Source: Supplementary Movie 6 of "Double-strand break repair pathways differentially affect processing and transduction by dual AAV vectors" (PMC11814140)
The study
The authors ask how host-cell DNA repair factors affect recombinant AAV genomes after they reach the nucleus, including joining of genomes to one another and transgene expression.

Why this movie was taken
It is one of three vehicle control movies (DMSO, 4-6), to be compared with three from cells given B02, a Rad51 inhibitor (1-3). Human U2-OS osteosarcoma cells stably express LacI-mNeonGreen with a nuclear localisation signal. The vector genome carries 64 lacO repeats and a CMV-mScarlet cassette; once double-stranded, it binds LacI-mNeonGreen and can appear as a bright spot over the dim unbound nuclear signal. Cells had 8 h of DMSO, then 1e6 vector genomes per cell. Only mNeonGreen is shown, in greyscale, single panel. Each frame is a maximum projection of a 10 µm stack, every 6 min; imaging ran about 4-48 h after transduction. This file has 315 frames (about 31 h if none were skipped); its exact start is not stated. The movie was cropped and registered to hold the nucleus steady, so black wedges at the edges are probably registration artefacts. No scale bar or clock.

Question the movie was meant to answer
How do the number, brightness, position and behaviour of labelled vector genome spots change over time without the inhibitor?

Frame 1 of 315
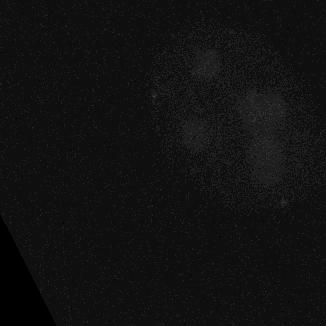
The nucleus of this U2-OS cell holds a pool of LacI-mNeonGreen that is searching for lacO DNA and so far has found little or none. AAV brings in single-stranded genomes, which LacI cannot bind. Only after uncoating and second-strand synthesis, or annealing of complementary strands, do the 64 lacO repeats become duplex and gather enough LacI to stand out as a spot. Each spot therefore reports double-stranded vector DNA, though one spot may hold one genome or several. In other work, host repair factors join AAV genomes into circles and concatemers; this vehicle-treated cell, with Rad51 uninhibited, shows the baseline against which B02 will be judged.

At present the unbound reporter fills the nucleus faintly, with four or so brighter, soft-edged patches. These are probably nucleoli, where NLS-tagged proteins often collect through their basic residues and RNA; they are too broad and diffuse to be single lacO arrays. Two weak points lie at the nuclear margin, and could be early genomes, or autofluorescent or cytoplasmic material above or beside the nucleus. No bright genome focus is present, so most vector DNA is probably still outside the nucleus, encapsidated or single-stranded, though LacI cannot distinguish these states.

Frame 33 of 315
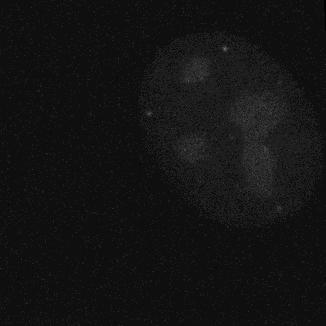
Over these three hours the nucleus has probably begun to display its first few double-stranded vector genomes. The two weak points at the margin have kept roughly the same places beside the envelope, fading at times, and now lie just inside a clearer nuclear outline. This favours LacI-bound genomes over stray cytoplasmic material, though autofluorescence is not excluded. A third point emerged near the opposite margin about halfway through and is now the brightest, as expected if a genome became duplex and loaded LacI. A fainter one beside a probable nucleolus is less certain.

The unbound reporter has also risen across the nucleus, perhaps through continued synthesis and import of LacI-mNeonGreen. More available LacI could brighten existing spots, so brighter spots need not mean amplified or joined genomes. The spots remain separate and I see no fusion. Their peripheral positions could reflect recent entry or tethering by chromatin, but three spots cannot establish a preference.

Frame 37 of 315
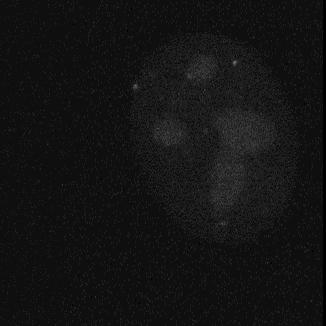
The whole nucleus turned by roughly 20 to 25° in about 24 minutes, and the main spots were carried with it. The probable nucleoli swung round in the same direction as the three marginal points, at about the same rate, and the points stayed separate. This coupling suggests that the points are held by chromatin, the lamina or the envelope rather than roaming freely, although material stuck to the outside of the nucleus could also be carried round. In other cells, dynein and actin forces acting through LINC complexes turn nuclei. Without the cell outline, I cannot tell whether the nucleus turned inside the cell or the whole cell turned.

The spot nearest the second probable nucleolus now lies on, or slightly beyond, the nuclear outline, which weakens my earlier placing of it just inside. It could be at the envelope or perinuclear. A fourth, very faint point in the opposite half comes and goes near the noise, so I would not count it as a new genome. I see no fusion or sustained brightening.

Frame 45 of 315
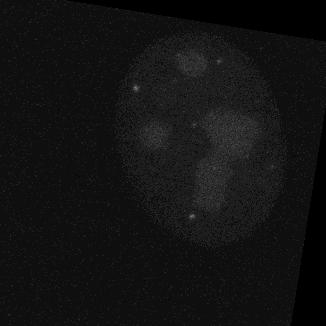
The nucleus probably holds more double-stranded vector genomes than the three clear marginal spots suggest. A faint spot beside the probable nucleolus nearest two of them recurs through most of this 48-minute interval before weakening again, supporting the uncertain one I noted earlier. Weaker points beside the largest probable nucleolus and near the far margin are visible at the end, but remain close to the noise. Gradual LacI loading could explain them.

Two marginal spots shift relative to the nucleoli, whose arrangement barely changes. One slides along the end of the elongated nucleolus, mostly late in the interval; the other now lies clearly inside the outline, so I withdraw my doubt that it was perinuclear. This suggests local chromatin-like mobility, although nuclear tilt or height differences could mimic it in projection. Both look brighter now while the third looks dimmer, but brightness fluctuates, and I see no fusion. The registered field tilts by about 9° while the nucleoli keep their orientation, so the nucleus probably turned by a similar amount and alignment cancelled it.

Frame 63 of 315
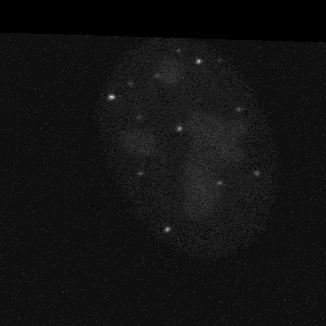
The nucleus is now accumulating double-stranded vector genomes: about five detectable spots have become roughly a dozen in 108 minutes, mostly during the second half. The faint candidates beside the largest nucleolus and near the far margin have persisted and brightened, so they were probably real genomes loading LacI. Others emerged faintly at separate sites, including the nuclear interior, with no visible splitting of existing spots. This fits independent second-strand synthesis or strand annealing, and weakens any impression of a purely peripheral pattern.

The older spots also brighten, most clearly late on. More LacI per array, DNA synthesis or joining could each contribute, but I see no merger. Meanwhile the nucleolar and diffuse signal does not rise, and the nucleoli fade, which argues against a growing reporter pool as the main cause. Reporter redistribution is possible, although a focus shift could sharpen spots and soften nucleoli. The spot beside the elongated nucleolus has drifted away toward the margin, while most others keep their neighbourhoods, consistent with constrained local movement.

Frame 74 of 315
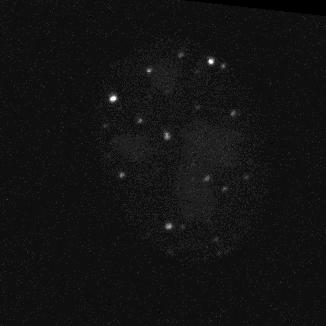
The nucleus continues to gain double-stranded vector genomes, going from about 13 detectable spots to at least 17 in 66 minutes. New faint points emerge in the interior, beside the bright spot farthest from the main group, and near the adjacent margin, again without visible splitting. At least one faint older point comes and goes, so the count is approximate.

The two brightest marginal spots intensify, mostly late, while the nucleoplasm and nucleoli dim to about half. The lacO arrays are probably drawing some LacI from the free pool, but in these projections the spots gain only about a sixth of the fluorescence that the diffuse pool loses. Bleaching, turnover or reduced synthesis of LacI probably removes much of the rest. Bleaching alone would not brighten the spots, but LacI loading cannot be separated from genome copying or joining.

Some genomes also change neighbours. A faint spot closes on the brighter one beside it, mainly late, and another appears to move from the margin toward the spot on the large elongated nucleolus, though a new faint spot near its old place makes its identity uncertain. Both pairs remain resolved. The central spot has just become elongated, perhaps two genomes overlapping in projection, so I would not call it fusion.

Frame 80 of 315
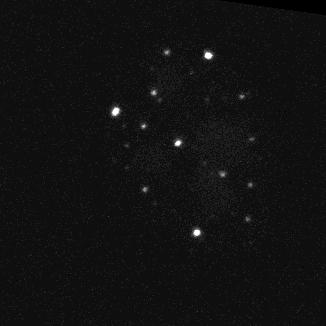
The genomes that already held the most LacI are intensifying over these 36 minutes, and some may be coming together. The faint spot beside one of the two brightest marginal spots closes in stepwise, touches it after about 24 minutes and is then no longer resolved, the best candidate for coalescence so far. The elongated central spot becomes compact and much brighter, and the marginal spot farthest from the main group brightens as its faint neighbour disappears. Clustering or repair-mediated joining would fit, but overlap in projection and glare hiding a weak spot remain possible. LacI cannot show covalent linkage.

Nucleoplasm and nucleoli dim until the outline nearly vanishes. The four leading spots roughly double, so bound arrays probably take up part of the free LacI, yet together the spots gain only about a quarter of the projected signal the diffuse pool loses. Some reporter must also be bleached, degraded or not replaced. Limited LacI could make further genomes harder to see. Even so, roughly 20 spots are detectable, several near the noise.

Most spots and the nucleoli also turn together by about 10°, with little change in the registration edge, so this is probably nuclear rotation. One marginal spot shifts further than its neighbours, suggesting additional local movement.

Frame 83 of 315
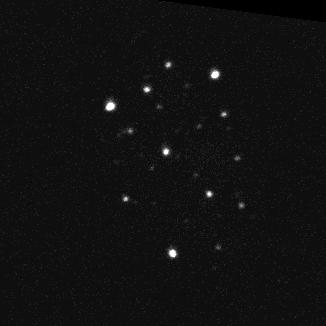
The nucleus made a fast, partly non-rigid turn while its vector genomes shifted locally. Almost all of the 10-14° rotation came in the last six minutes, carrying the spots round together. The tilt of the registration edge barely changed, so alignment probably did not create this turn. Distances between some bright genomes lengthened beforehand, suggesting nuclear deformation or tilt in projection.

Neighbouring genomes were not committed to joining. The faint spot beside an interior genome moved to about twice its former distance, whereas another faint spot approached its brighter neighbour, leaving a hazy link but no fusion. Proximity is therefore reversible for some pairs. One of the brightest marginal spots changed from elongated to rounder, and none visibly split, which is compatible with coalescence but not proof of it.

Several intermediate genomes brightened, most clearly late, as nucleoplasm and nucleoli faded again. This continues the apparent transfer of LacI onto arrays, although focus may contribute. The count shows no clear gain; limited free LacI could hide new genomes.

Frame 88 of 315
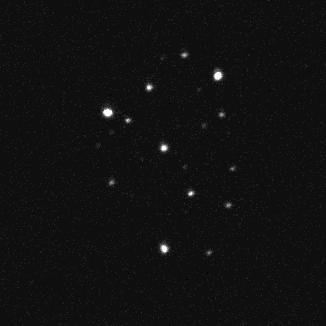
The vector genomes keep moving past one another without stable joining. A faint spot comes nearly into contact with an interior genome within six minutes, then lies apart again at the next time point; a similar faint spot later appears on the far side and may be the same one. The hazy link I noted also comes apart: its brighter member leaves its faint neighbour and swings round toward a very bright marginal genome, mostly in the last 12 minutes, but remains resolved. Contact alone is therefore a weak predictor of fusion here.

The bright genomes largely keep their overall arrangement, though different pairs rotate by different amounts and one marginal spot moves away from its neighbour. Local chromatin movement plus nuclear deformation or tilt would explain this better than rigid turning.

Spot gain and brightening appear to have paused. The approaching genome brightens, but several intermediates dim slightly and I see no convincing new ones. Limited free LacI is probably one constraint, since the nucleoplasm is almost dark; focus could also contribute.

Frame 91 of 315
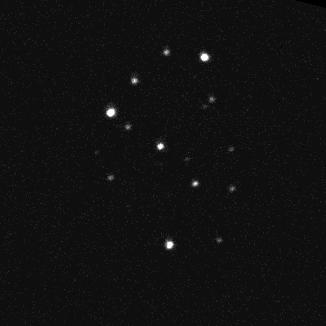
The vector genomes keep shuffling within a turning nucleus, and close contact is still not becoming stable joining. The genome beside one of the very bright marginal spots moves in over 12 minutes, then returns to about its former distance six minutes later. It swings around that spot against the overall turn, so its motion is probably local, though tilt could exaggerate it. Elsewhere, a faint interior genome roughly halves its distance to its neighbour, mostly in the last 12 minutes, but both stay resolved. Another faint one nears a marginal spot and is then lost, without that spot brightening, so I would not call it fusion.

Most spots turn by roughly 5-12°, chiefly in one six-minute step, while their spacing changes unevenly. This suggests nuclear deformation or tilt, although shifting registration makes the angle uncertain.

About 19 detectable genomes fall to 16 as the faintest vanish and several intermediates dim. Bleaching, focus or loss of LacI to stronger arrays could explain this; it need not mean loss of DNA.

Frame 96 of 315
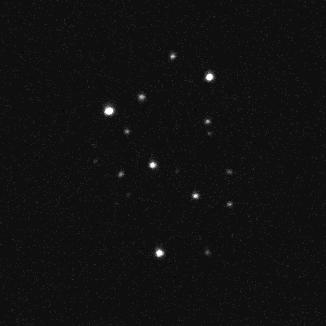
The vector genomes stay mobile and mostly separate, and a faint interior pair now shows directly that loss of resolution is not fusion. Its two spots blur into one elongated patch 18 minutes in, separate within six minutes, and end with the fainter member on a different side. The spot beside one of the very bright marginal genomes repeats its earlier behaviour, moving in within six minutes and back out over the last 12, past its starting distance. These reversals weaken my earlier coalescence candidate, which rested on a faint spot becoming unresolved.

One approach is steadier: an intermediate genome on the marginal side nearly halves its distance to the bright central one, yet remains distinct. Local chromatin motion is probable. Late on, much of the array turns about 5° and its longest span shortens, suggesting nuclear tilt or deformation too.

The brightest genomes show no clear further gain. One or two near-noise spots recur, so some genomes lost from view earlier may merely have been too dim to detect.

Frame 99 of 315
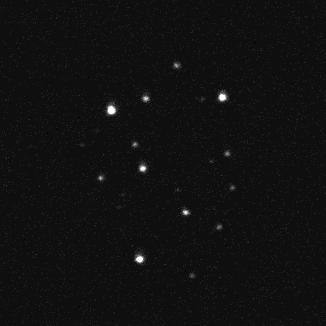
The nucleus makes another sudden turn, and its vector genomes then go on moving locally without fusing. The bright genomes swing round together by about 10°, almost entirely in the first six minutes, with spacings among the most widely separated bright spots nearly kept. That suggests they ride on shared chromatin, although registration also shifts at that step and may contribute to the angle.

Movements beyond this turn show that individual loci are loosely held. The genome that had come closest to the bright central one moves back out, so the steadier approach I noted does not look like a commitment to joining. A different intermediate genome closes on that central spot within 12 minutes, but then stops and stays resolved. The faint interior pair widens as its weaker member swings round its partner.

The leading genomes show no sustained brightening. A near-noise point beside one very bright marginal spot could be a weakly loaded genome, but is not yet a secure gain.

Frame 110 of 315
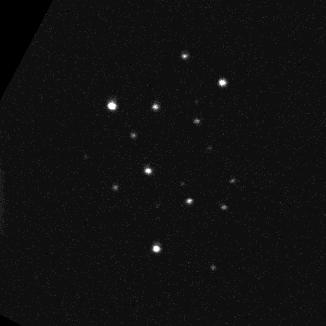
One vector genome is now travelling a long way through the nucleus while most others keep their relative places. From the margin opposite the brightest genome, it moves inward fairly steadily over 66 minutes, passing a faint neighbour and more than halving its distance to the genome beside that brightest spot. It stays separate with no clear brightening. Its persistence exceeds the earlier back-and-forth jostling, so it is probably weakly tethered or carried by a shifting chromatin domain; movement in depth could distort the path.

The large bright genomes turn together by about 5-6°, mostly between 42 and 54 minutes, with spacings nearly kept. The registration edge tilts the opposite way, so alignment probably did not create this turn. Around the bright central genome, one neighbour moves in then stalls, while the one that had closed on it pulls away late, again without joining.

Roughly 17 genomes remain detectable, with no secure gain. One very bright marginal genome has lost close to a fifth of its signal over the hour, after allowing for its saturated core, while the other leading genomes lose less than a tenth. LacI loading has therefore passed its plateau at one array at least, and scarce free reporter may hide new genomes.

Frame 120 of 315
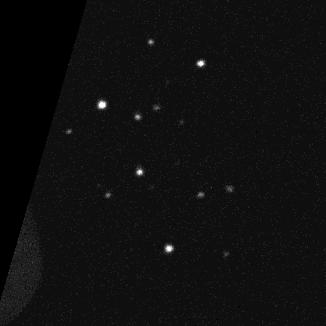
Two vector genomes show how far individual loci can roam and how close they can come. One, lying between the brightest spot and the central one, passes close by the brightest within 18 minutes and then continues to its far side, mostly before 42 minutes, with no capture. Two weak genomes on the opposite side converge over the hour, touch at about 36-42 minutes and end as one hazy patch. It is not clearly brighter than its parts, and earlier pairs reopened, so this is a candidate for clustering, not evidence of joining. The previous long-range traveller halves its remaining gap to its neighbour, then stalls, still resolved.

The general turn of the array roughly matches the registration tilt, so I would not read it as nuclear rotation.

What is probably a neighbouring nucleus enters view with brighter diffuse LacI and no distinct focus in the visible part. Its reporter has not bleached away, which is compatible with arrays depleting LacI in the main nucleus. It cannot rule out bleaching, because other vehicle-treated nuclei from this experiment began several times brighter than this one, so the neighbour may simply have had more LacI to lose. All the leading genomes now dim, by about 10-20% over the hour, as do several intermediates, and I see no secure gain.

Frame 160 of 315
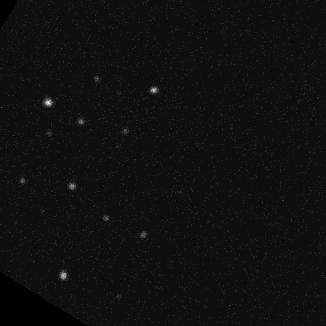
The vector genomes are losing LacI signal while remaining mostly separate. Over these four hours the leading spots and several intermediates dim progressively, the bright central one especially, yet about 16 genomes remain detectable in a recognisable arrangement. That looks more like less reporter per array than wholesale DNA loss. A shrinking LacI pool, altered binding or focus could contribute; bleaching also could, although the neighbouring nucleus still shows strong diffuse LacI two hours in, before leaving view.

The hazy pair I called a clustering candidate probably reopens by 42 minutes, draws close again by 78, then shows as one spot from two hours onward. With no brightness gain, joining cannot be distinguished from overlap or loss of one weak member.

A marginal genome approaches the brightest spot, swings around it and moves away uncaptured, while two interior neighbours roughly double their separation. The general turn matches registration tilt, but the array lengthens by about 10% along one axis, suggesting nuclear deformation or tilt.

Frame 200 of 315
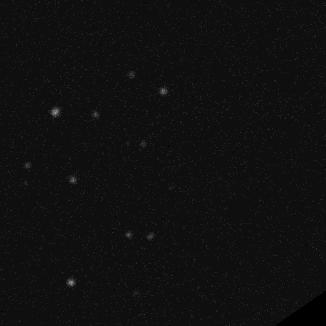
The vector genomes continue to dim, but one approach now ends in lasting contact. A weak genome beside the brightest spot swings round it, closes in from about 3.2 h and touches it at 3.5 h. For the last half hour it is no longer separate; instead the bright spot is often elongated, with a shoulder that changes side, as two arrays in close contact would look. The bright spot does not gain outright, but it falls less than the other leading spots over this stretch, as expected if it absorbed a weak signal. Clustering is therefore plausible; half an hour is too short to call it joining, and overlap is not excluded.

Over the four hours the leading spots lose about a third of their signal, with no visible return of diffuse LacI to the nucleoplasm. Bleaching or turnover of LacI would fit better than simple release, although LacI spread through the nucleus might be too faint to see. About 13 genomes remain detectable; missing weak ones need not be lost DNA. Two intermediates approach to roughly a third of their separation, then partly reopen, and another pair closes by almost 40%, in uneven steps, but remains distinct.

The array's orientation barely changes while the registration edge tilts by over 20°, so the nucleus probably turned slowly and alignment cancelled it. Uneven spacing changes again suggest local chromatin motion.

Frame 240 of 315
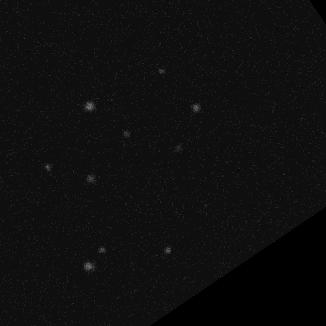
The vector genomes trade neighbours, and a second close contact forms. A weak genome beside a bright marginal one moves in and is no longer resolved from about 3.4 h; the marginal spot then shows a shoulder for some of the next half hour and gains about as much signal as the weak one carried. This looks like overlap or clustering of two arrays rather than loss of one. The earlier contact at the brightest spot has not visibly reopened.

The two intermediates that lay close together part to about three times their separation, almost all in the last 80-90 minutes. One of them heads toward the same marginal genome, closing roughly 70% of the gap yet staying resolved. The genome beside the brightest spot swings around it by about 30°, well beyond the 6-12° turn of the array. Because the registration edge ends at nearly its starting tilt, the smaller turn is probably nuclear rotation, with local chromatin motion added.

About 13 detectable genomes fall to 10 or 11 as the weakest reach the noise or become unresolved. The steep fading has nearly stopped: the leading spots lose 10% or less over these four hours, and one marginal genome brightens by about a quarter. LacI per array is probably close to balance.

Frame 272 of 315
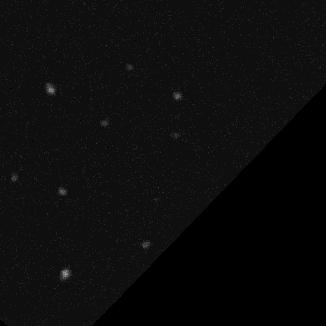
The best candidate yet for vector genomes coming together appears here. The intermediate genome that had been closing on a bright marginal one touches it within about 18 minutes, stops being resolved within 30 and does not reappear over roughly the next 2.7 hours. Over the first two hours after contact the merged spot carries close to the summed signal of its separate parts, and it is strongly elongated for the first 40 minutes, as two arrays in contact would be. Loss of the weaker array is therefore unlikely, and unlike the earlier pairs that reopened this fits lasting clustering and perhaps joining. Overlap in depth remains possible, and LacI cannot show a covalent link. The spot later exceeds that sum, so it also gains LacI or DNA.

The other main genomes keep their arrangement while the array widens gradually by about 15-20% along its long spans, probably because the nucleus flattens or tilts. Its orientation barely changes while the registration edge tilts by about 12°, so the nucleus probably turned and alignment cancelled it.

About nine clear genomes remain, plus a near-noise one. Fading has stopped, and several survivors that met no neighbour are now about 15% brighter, so LacI loss is probably being matched or slightly exceeded by new binding.

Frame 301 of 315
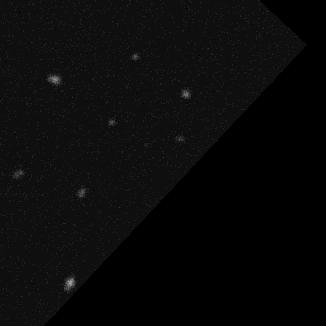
The surviving vector genomes are brightening again while staying at separate loci, with no new visible joining. Over nearly three hours almost all the tracked genomes gain, from about 10% in the brightest to 40-50% in some of the weaker and intermediate ones. They rise together, including genomes that met no neighbour, so joining cannot be the general cause. A renewed supply of LacI being captured by under-filled arrays is probable, since no diffuse LacI returns; genome copying, or flattening that brings arrays into better focus, could contribute.

Eight clear spots remain in view, but the ninth was not lost from the nucleus: the image border first clips and then excludes it, probably because the cell crawls toward the edge of the imaged area, although stage drift could do the same. The near-noise point recurs beside it before also being excluded, so it is probably a weakly loaded genome.

One interior genome moves about a third farther from its marginal neighbour. Other spacings change less, and the array lengthens by about 10% along its longest span, suggesting local chromatin motion plus nuclear flattening or tilt.

The two brightest genomes stay single, one of them often elongated. The latest coalescence candidate shows no reopening, but remains unproven.

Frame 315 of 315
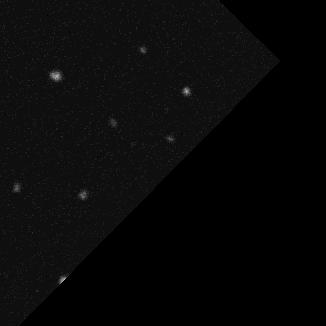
The nucleus ends the movie with its surviving vector genomes at separate loci and still brightening together. All seven that stay fully in view gain about 10-20% in the last hour or so, continuing the rise already under way, with no diffuse LacI return. Such a parallel gain points to a shared cause, probably fresh LacI being taken up by the arrays, rather than events at single genomes.

The genome at one end of the array swings about 10° around its neighbour and stays there. Opposite it, a weak marginal genome and a near-noise point move inward, mainly in the last half hour, but remain resolved. That point recurs throughout, so it is probably another weakly loaded genome. Orientation barely changes, favouring local chromatin motion, though tilt could contribute. One bright marginal genome vanishes and returns only because the image border crosses it. The other ends more compact without splitting, which does not prove coalescence.

Overall, without B02 this cell gained roughly 20 duplex-vector spots as diffuse LacI fell, then declined to eight or nine detectable ones that dimmed and later partly recovered. Most early contacts reopened, but three late ones, at the two brightest loci, did not; the other lost spots may have dimmed, clustered, left view or been degraded.

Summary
LacI-mNeonGreen roams the nucleus until AAV genomes become double-stranded, then gathers on their lacO arrays. Frame 1 shows diffuse reporter, probable nucleoli and two weak points. A few candidate genomes were present by 3.2 h of movie time. The main gain followed: about five spots at 4.4 h, a dozen at 6.2 h, at least 17 at 7.3 h and roughly 20 at 7.9 h. New spots appeared at separate sites without visible splitting, as expected of independent second-strand synthesis or annealing. Early spots brightened while nucleoplasm and nucleoli darkened, so arrays probably took up free LacI, but they gained less than a third of the fluorescence the diffuse pool lost in projection. Brightness peaked near 8.5 h. Leading spots then dimmed, slowly at first, as genomes jostled, touched and usually separated. By about 20 h they held roughly a sixth to a third of their peak, and 10 or 11 spots remained at 24 h. From about 25 h the survivors brightened again together, most by about 40-85% by the end, with eight or nine detectable at 31.4 h. Registration probably hid some nuclear rotation. Replication, integration, covalent joining and mScarlet expression are not shown.

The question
The movie answers partly, for one control cell. Spot number rises (frames 45-80), plateaus, then falls (120-315), although late counts are lowered by dim reporter, contacts and the image border. Brightness rises to about frame 85, declines to about frame 205, levels, then rises from about frame 250 to 315. Genomes occupy both margin and interior, and the broad arrangement of the main ones persists from frame 96 through 160 to 315. They move locally, ride nuclear turns and occasionally roam far (99-120). Most early contacts reopen (84-100). Three later ones, at the two brightest loci, do not: frame 195 at one, frames 234 and 243 at the other. After the last, the merged spot carried close to the sum of its parts, so clustering is likely, joining unproven. Projection prevents depth measurement, and an effect of Rad51 needs the matched sets of movies.

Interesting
1. The array of surviving genomes spreads. The three spans between its brightest marginal genomes end about 26%, 33% and 47% longer than at frame 74, not steadily. The nucleus may be enlarging, flattening or tilting. I also saw no mitosis in 31 h, which could reflect slow or arrested cycling, or the choice of cell. Confidence: moderate for spreading, low for cause. Test: 3D nuclear volume with a DNA marker and FUCCI, with and without AAV.

2. Reporter supply may set what is visible. Diffuse LacI vanished as spots brightened, but in the other two vehicle-control movies most of the diffuse signal was lost before bright spots formed, so bleaching, turnover or reduced synthesis matters as well as capture. A brighter neighbouring nucleus does not separate these. The late parallel brightening suggests renewed LacI supply. Dim genomes may therefore be missed. Confidence: high for the late rise, moderate for limited reporter, low for its cause. Test: vary exposure, LacI level and vector dose, and count genomes by DNA FISH.

3. Mobility differs between genomes. One crossed much of the nucleus while others held their neighbourhoods, perhaps through weaker chromatin tethering. Confidence: moderate for motion, low for mechanism. Test: 3D tracking relative to labelled chromatin, then FISH for episomal or integrated DNA.

